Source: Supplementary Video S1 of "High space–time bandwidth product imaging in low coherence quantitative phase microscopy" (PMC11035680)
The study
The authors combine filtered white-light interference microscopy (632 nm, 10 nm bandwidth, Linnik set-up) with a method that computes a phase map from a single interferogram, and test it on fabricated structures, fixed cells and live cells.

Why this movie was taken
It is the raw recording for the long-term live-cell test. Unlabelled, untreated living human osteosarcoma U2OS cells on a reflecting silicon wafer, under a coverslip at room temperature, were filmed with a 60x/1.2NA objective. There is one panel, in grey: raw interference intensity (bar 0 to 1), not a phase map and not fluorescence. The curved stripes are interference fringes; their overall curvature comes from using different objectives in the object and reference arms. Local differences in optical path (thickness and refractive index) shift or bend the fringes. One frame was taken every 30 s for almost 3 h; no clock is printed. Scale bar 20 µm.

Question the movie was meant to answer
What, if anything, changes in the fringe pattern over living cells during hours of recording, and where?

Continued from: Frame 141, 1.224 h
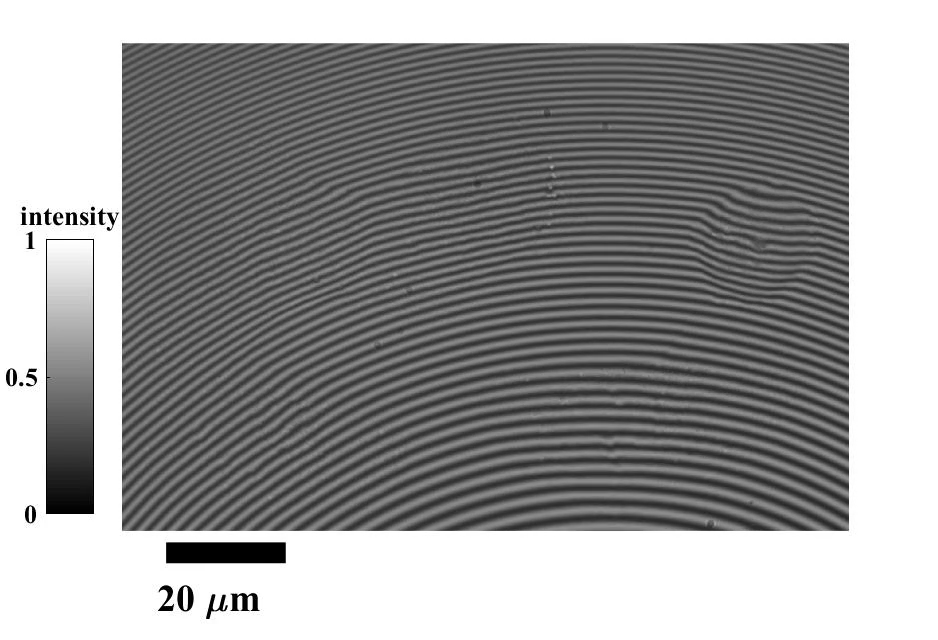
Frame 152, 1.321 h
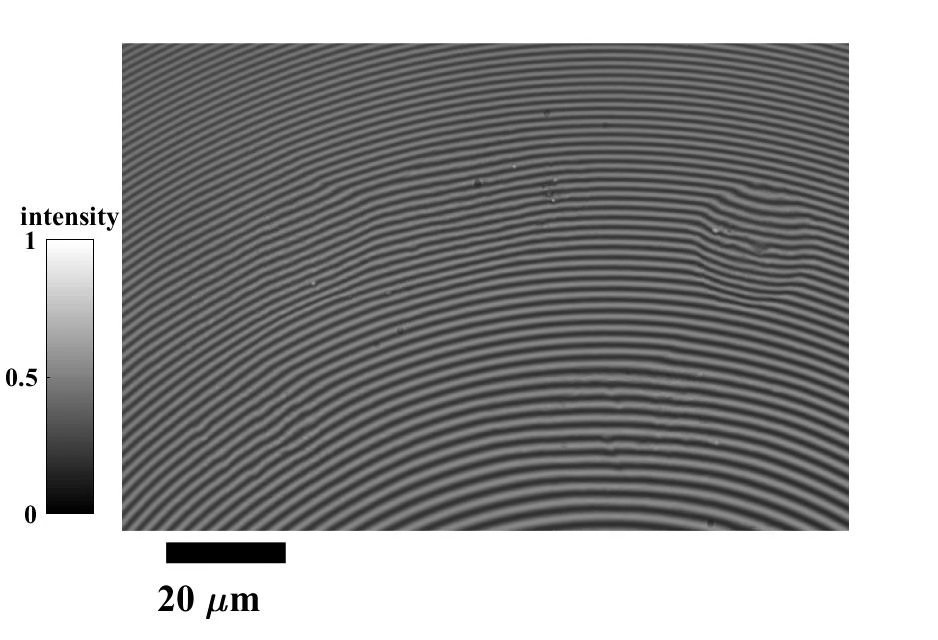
The second rounded cell flattens clearly over these 5.8 minutes, its peak phase dropping from about 4.7 to 4.5 rad. The elongated neighbour stays low and the join to the flat cell beyond it thickens again, as expected if cells in the cluster are spreading into one another's margins. The isolated rounded cell, by contrast, keeps its diameter and strong fringe displacement; without firm adhesion a cell can stay round, but adhesion is not reported here.

An inclusion near that cell's inner edge is bright at 1.242 h, dark at 1.286 h and bright again by 1.303 h, staying within about a micrometre. That reversal favours changing fringe phase over one granule.

A bright grain along the lower flank of the second rounded cell also holds its site. The row's lower grains fade, but earlier returns make hiding likelier than loss. The two dark specks over bare wafer are again seen at their fixed sites as the fringes pass, and say nothing about organelles.

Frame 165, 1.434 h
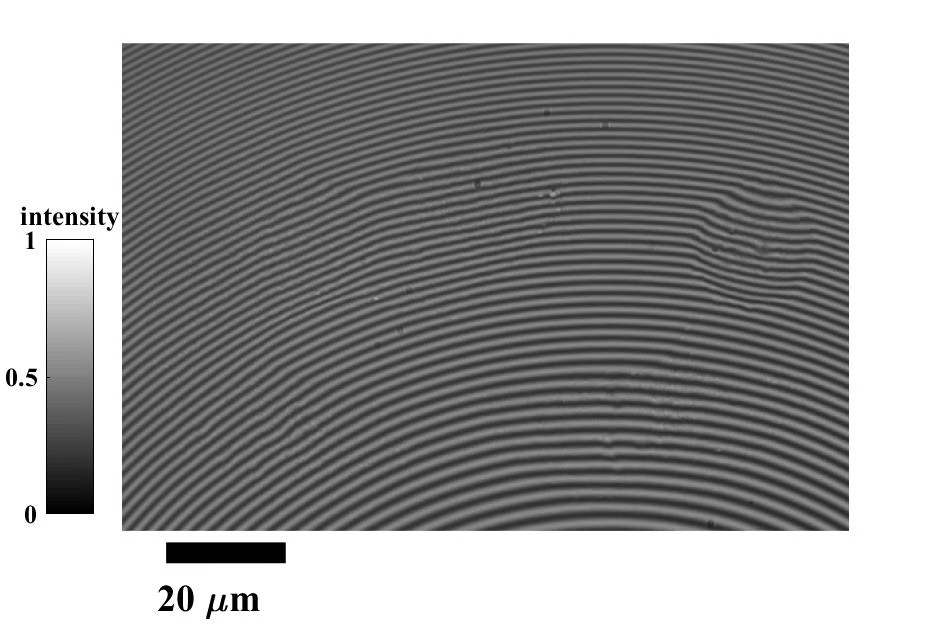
One inclusion in the isolated rounded cell now shows sustained displacement. It creeps along the cell's inner edge toward the nearest flat cell, covering about 3 µm through several intermediate positions, while the cell's border, a neighbouring inclusion and a dark body deeper inside stay nearly in place. Because the steps keep one direction as the inclusion turns dark, bright and dark again, fringe phase or sample drift alone is an unlikely cause. It is best read as a mobile granule, probably a vesicle or lipid droplet. About 0.007–0.008 µm/s is slow enough for cytoplasmic flow, cortical movement, crowded diffusion or halting motor transport.

Meanwhile the second rounded cell drops to about 4.3 rad, so it has lost nearly a third of its peak phase since the start. The cluster's total phase is unchanged, which favours flattening over loss of mass. The join between the elongated cell and the flat cell nearest it is now almost 1 rad thick.

A bright grain on the lower flank may also shift, less securely. The row keeps its site at the oval cell's edge, apart from the common drift.

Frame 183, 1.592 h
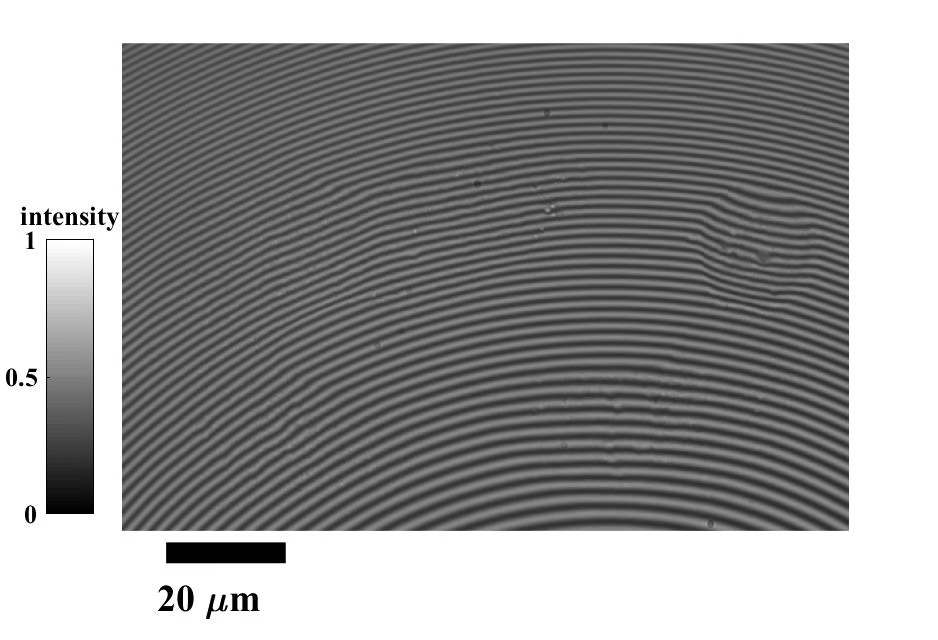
The left-hand cells continue to spread, more slowly: the second rounded cell lowers from about 4.3 to 4.2 rad, and the gap between its elongated neighbour and the flat cell nearest it is now bridged by about 1 rad of phase. The isolated rounded cell stays tall and unlysed.

The creeping inclusion in that cell probably moves about another micrometre in its earlier direction by 1.47 h, then stops for at least two minutes. A limited excursion fits a granule carried by cytoplasmic or cortical flow, or halting transport, better than a long motor run.

Near the flat cell beside the isolated one, a bright grain shows at 1.461 h and one about 5 µm away at 1.487 h, which then stays within 1–2 µm until it fades. If they are one vesicle it moved and paused. The dark body beyond it is dust in the optics at a fixed site, visible alongside the grain, so it is not the vesicle's resting place. Fine grains also become visible nearby from 1.513 h, perhaps organelles coming into focus. The row's brightness redistributes, and its upper members seem to loosen from a single line.

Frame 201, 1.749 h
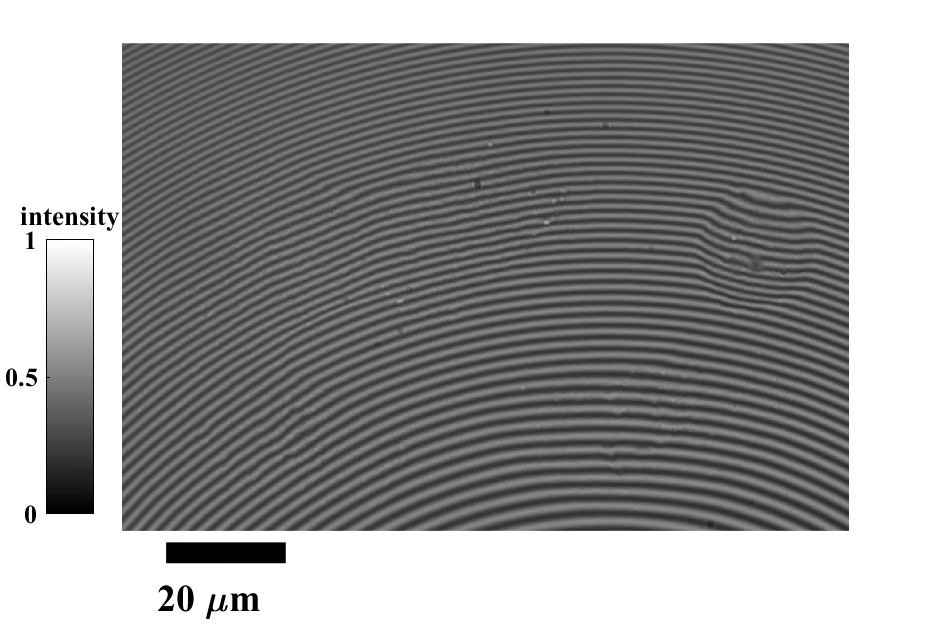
One dense body in the isolated rounded cell creeps 1–1.5 µm over these 9.4 minutes, toward the cell's lower, inner side. A bright inclusion at the inner edge, the border and the cell as a whole move much less, so sample drift or rotation is an unlikely cause. Near 0.002 µm/s, slow cytoplasmic flow or crowded diffusion of a granule would fit, as would rearrangement carrying a nucleolus; passing fringes could still distort its apparent centre. Blebs continue to come and go on the border.

The second rounded cell stays near 4.2 rad, so its flattening has slowed, and the bridge between the elongated cell and the flat cell nearest it no longer thickens.

The dark spot that fades near the other flat cell is a speck fixed in the optics, revealed and hidden by the fringes, and not a halted organelle. Grains at the oval cell's outer edge brighten and fade; they no longer form one tight row, and a large bright grain stands out a few micrometres below it at the end.

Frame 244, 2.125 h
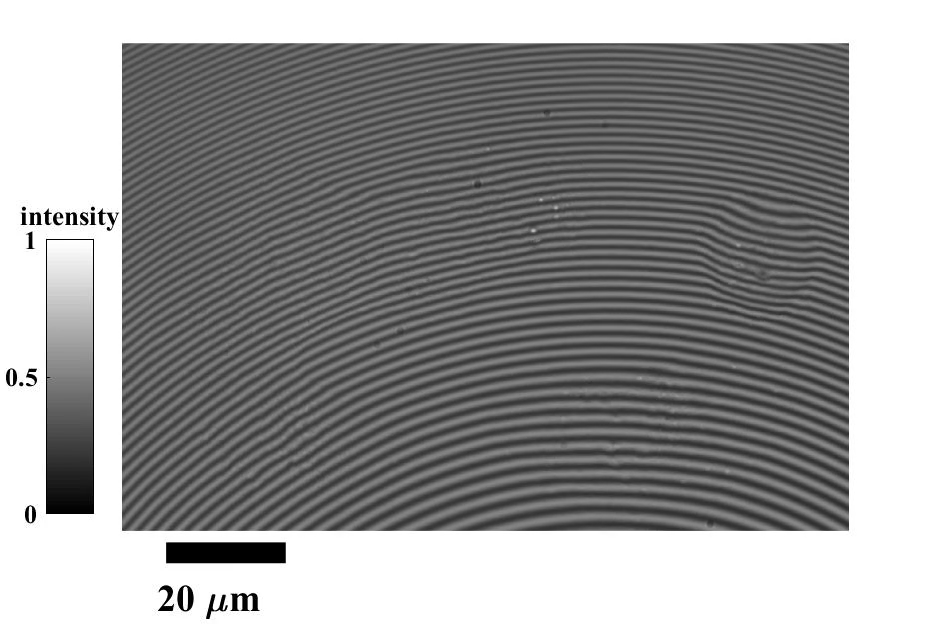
The second rounded cell flattens again over these 22.6 minutes, its peak phase falling from about 4.2 to 3.8 rad. The cluster's total phase stays within about 1% of its starting value while its footprint keeps growing, so the cell is spreading its mass, not losing it.

All the cells, including the flat cell nearest the isolated one, shift about 0.7–1.3 µm in the same direction, so slow sample drift is still present. It accounts for much of the displacement of the isolated rounded cell's contents. The dark body travels a little over 2 µm, about a micrometre more than its cell, so a slow internal rearrangement remains; cytoplasmic flow or crowded diffusion would suffice. Nothing here reports actomyosin repositioning of a nucleus.

A large bright grain below the old row at the oval cell's edge stays near one place from about 1.79 h, with smaller grains around it. At the upper edge of the flat cell nearest the isolated one, a bright grain seen intermittently may creep about 3 µm sideways, suggesting a crowded organelle. The dark spot visible from 1.942 h is a fixed speck in the optics.

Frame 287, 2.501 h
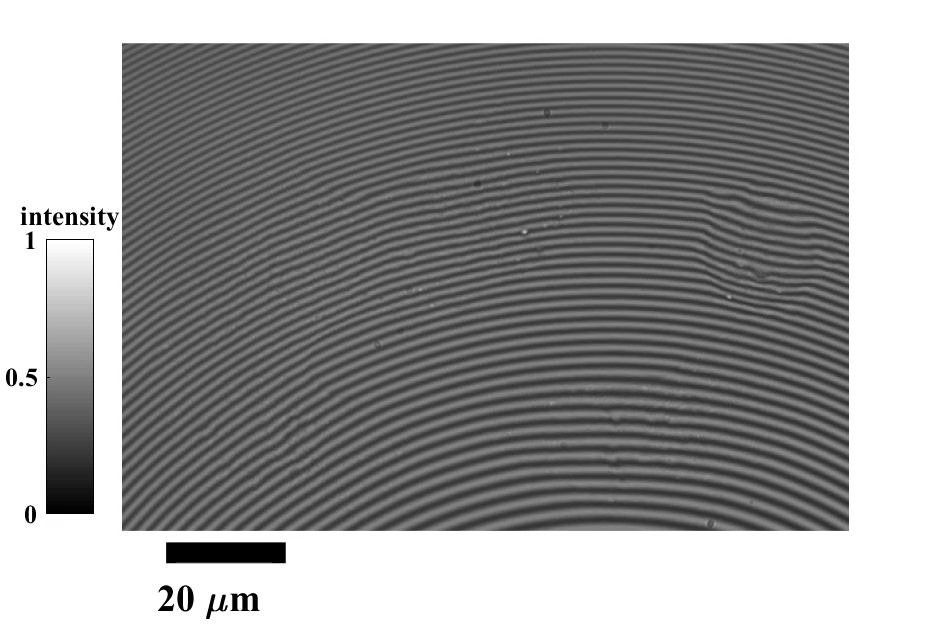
The isolated rounded cell stays in place over these 22.6 minutes, its dark body and a bright inclusion each remaining within about a micrometre, as the common drift nears its end. Its border remains lively: bumps of 2–3 µm appear at new places within a minute, as blebs would, while its inner contour hardly changes.

A bright grain stands out at that cell's lower, inner border from 2.248 h. It shifts about 1.5 µm, mostly along the border, by 2.309 h, then stays within about a micrometre. No arrival path is seen; a vesicle or lipid droplet in peripheral cytoplasm would fit, as would a surface particle.

The second rounded cell changes little, from about 3.8 to 3.75 rad, so its flattening has slowed again. The bridge between the elongated cell and the flat cell nearest it stays near 1 rad.

At the oval cell's edge the brightest grain creeps about 1.5 µm away from the isolated cell, keeping its course as it turns dark and bright again. This is against the slight drift, so the grain itself moves; at near 0.001 µm/s, crowded diffusion or slow cytoplasmic flow fits better than sustained motor transport.

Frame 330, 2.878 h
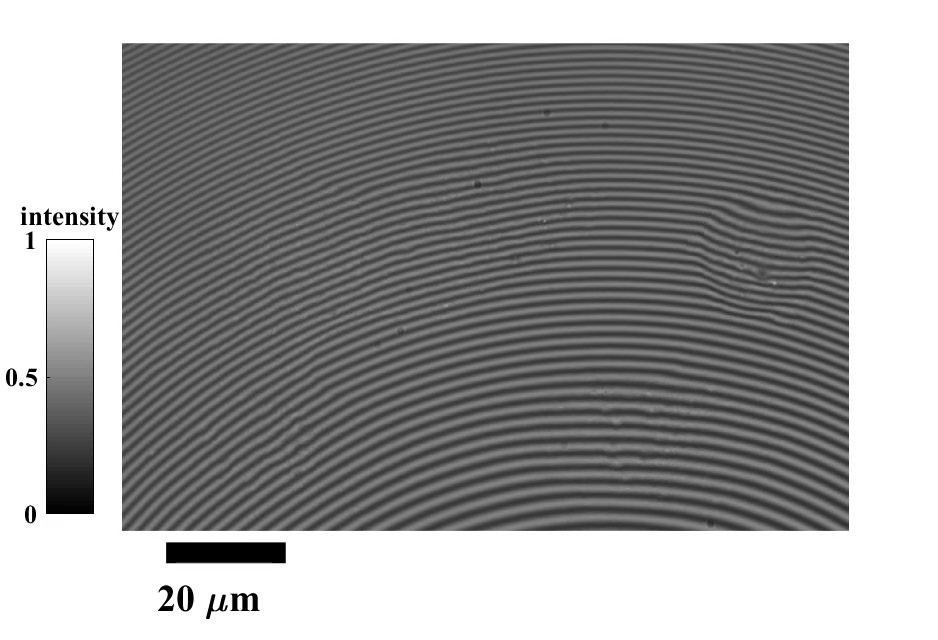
The second rounded cell lowers a little more, from about 3.75 to 3.6 rad, leaving it no thicker than the oval cell beside it. It now has the broad, gentle profile of a spreading cell, and the cluster's conserved total phase argues against loss of mass.

The isolated rounded cell has not followed: it stays in place and steep-sided, its dark body holding within about a micrometre. Blebs keep forming on its border, some larger than before. That is evidence of a working cortex, although late blebbing can also accompany stress or death, so viability is not proved.

One grain at the oval cell's edge, seen from 2.624 h, shifts about a micrometre by 2.694 h. It then probably moves 3–4 µm away from the isolated cell by 2.755 h and stays there, while a neighbouring grain barely moves. A net speed near 0.02 µm/s followed by a pause fits halting transport or cytoplasmic flow; a loose particle would also fit.

Inside the isolated cell, a bright grain near the lower border holds until 2.755 h and may then shift 1–2 µm toward the dark body, perhaps a granule loosely confined in cytoplasm.

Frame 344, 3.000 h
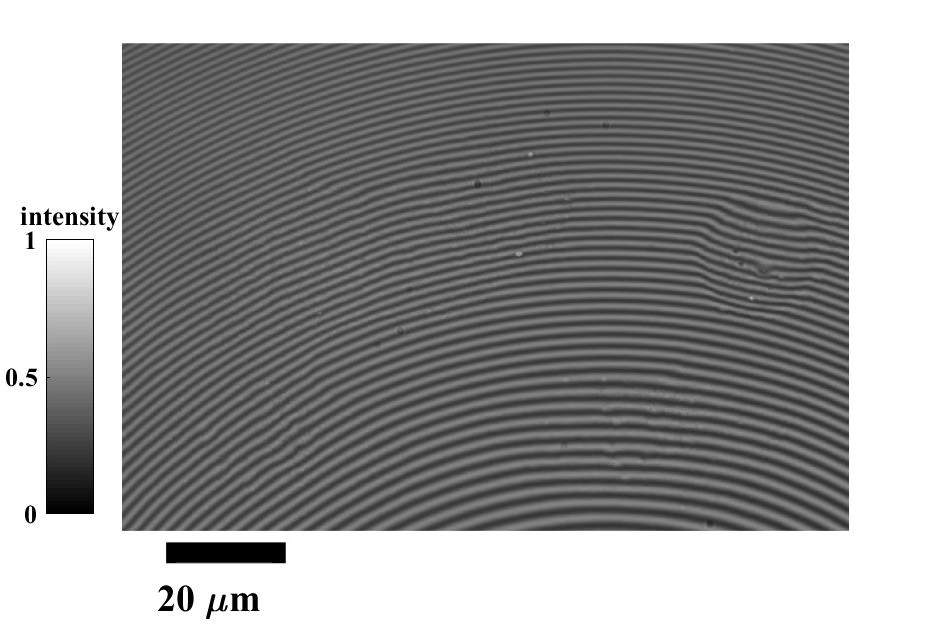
The cells keep their layout to 3.0 h. The second rounded cell ends near 3.55 rad, little changed in these minutes but 40% below its start, while the isolated rounded cell is still round and steep-sided. Its dark body stays within about a micrometre, and blebs still appear on its border, including a prominent one on its far side.

At the oval cell's edge, a large grain turns from dark to bright by 2.956 h with almost no displacement, so shifting fringes over one organelle or particle explain it better than new material. A bright grain also shows inside the isolated cell's lower border, and another at the oval cell's upper margin; both then stay put. Neither has a visible path, so they may only have been revealed in place.

One small grain probably shifts 1.5–2 µm toward the isolated cell between 2.895 and 2.939 h, then holds and fades. Near 0.01 µm/s, this fits confined diffusion or halting transport.

Over three hours the lasting cellular change was therefore the flattening of the second rounded cell and its elongated neighbour, beside a rounded cell that blebbed without spreading. No lysis occurred; viability remains unproven.

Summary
Six U2OS cells at different stages of spreading share the field. The compact dense domain is a whole, isolated rounded cell; the sloping region is a second rounded cell between an elongated and an oval cell; two flat cells lie nearby. Over 3 h the second rounded cell flattens, its peak phase falling from about 6.2 to 3.55 rad, fastest in the first 1.5 h, and its elongated neighbour thins with it. The four clustered cells widen from about 2030 to 2320 µm² while their total phase stays within about 1%, so dry mass is spread rather than lost. A gap between the elongated cell and a flat cell closes by about 1.6 h. The isolated cell keeps its 16 µm mid-height width and blebs throughout. All cells drift together by about 7–9.5 µm, most of it before 1 h. No lysis was seen.

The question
The movie answers it once the fringes are read as phase. Lasting change lies over the left-hand cells, where fringe bending weakens and spreads (0, 0.883, 1.434 and 3.000 h). Over the isolated rounded cell strong bending persists, but its border changes from minute to minute. Some grains, mostly at the oval cell's outer edge and inside the isolated cell, move by micrometres; many others only flicker as fringes pass. Bare wafer keeps smooth fringes, apart from whole-field changes in phase and contrast, including an abrupt rise near 0.59 h. Several dark spots stay fixed while the cells drift, so they are dust in the optics, not organelles. Phase does not identify organelles or prove viability.

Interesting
1. The second rounded cell flattens at constant cluster mass. It may be spreading after plating or after mitosis; in spreading fibroblasts, too, high dry-mass density gives way to flattening [PMC7463699]. I am confident of the flattening, unsure of its trigger. Longer recording from plating, a DNA marker and an adhesion block would test it.

2. The isolated cell forms outgrowths of 2–3 µm that turn over in about a minute and never settles into spreading. Blebs in other cells retract over 1–2 min [PMC4632591], and rounded cells can store spare surface in bleb-like protrusions [PMC4807848]. Confidence in the motion is high, in blebs moderate; blebbistatin, a membrane label and a viability dye would test cause and health.

3. One inclusion crept about 3 µm along that cell's inner edge between 1.321 and 1.434 h while its neighbours stayed put, then stopped within minutes. Cytoplasmic or cortical flow, crowded diffusion or halting transport could carry it. I am fairly sure it moved, unsure what it is. Lysosome and lipid dyes, then nocodazole, would test this.

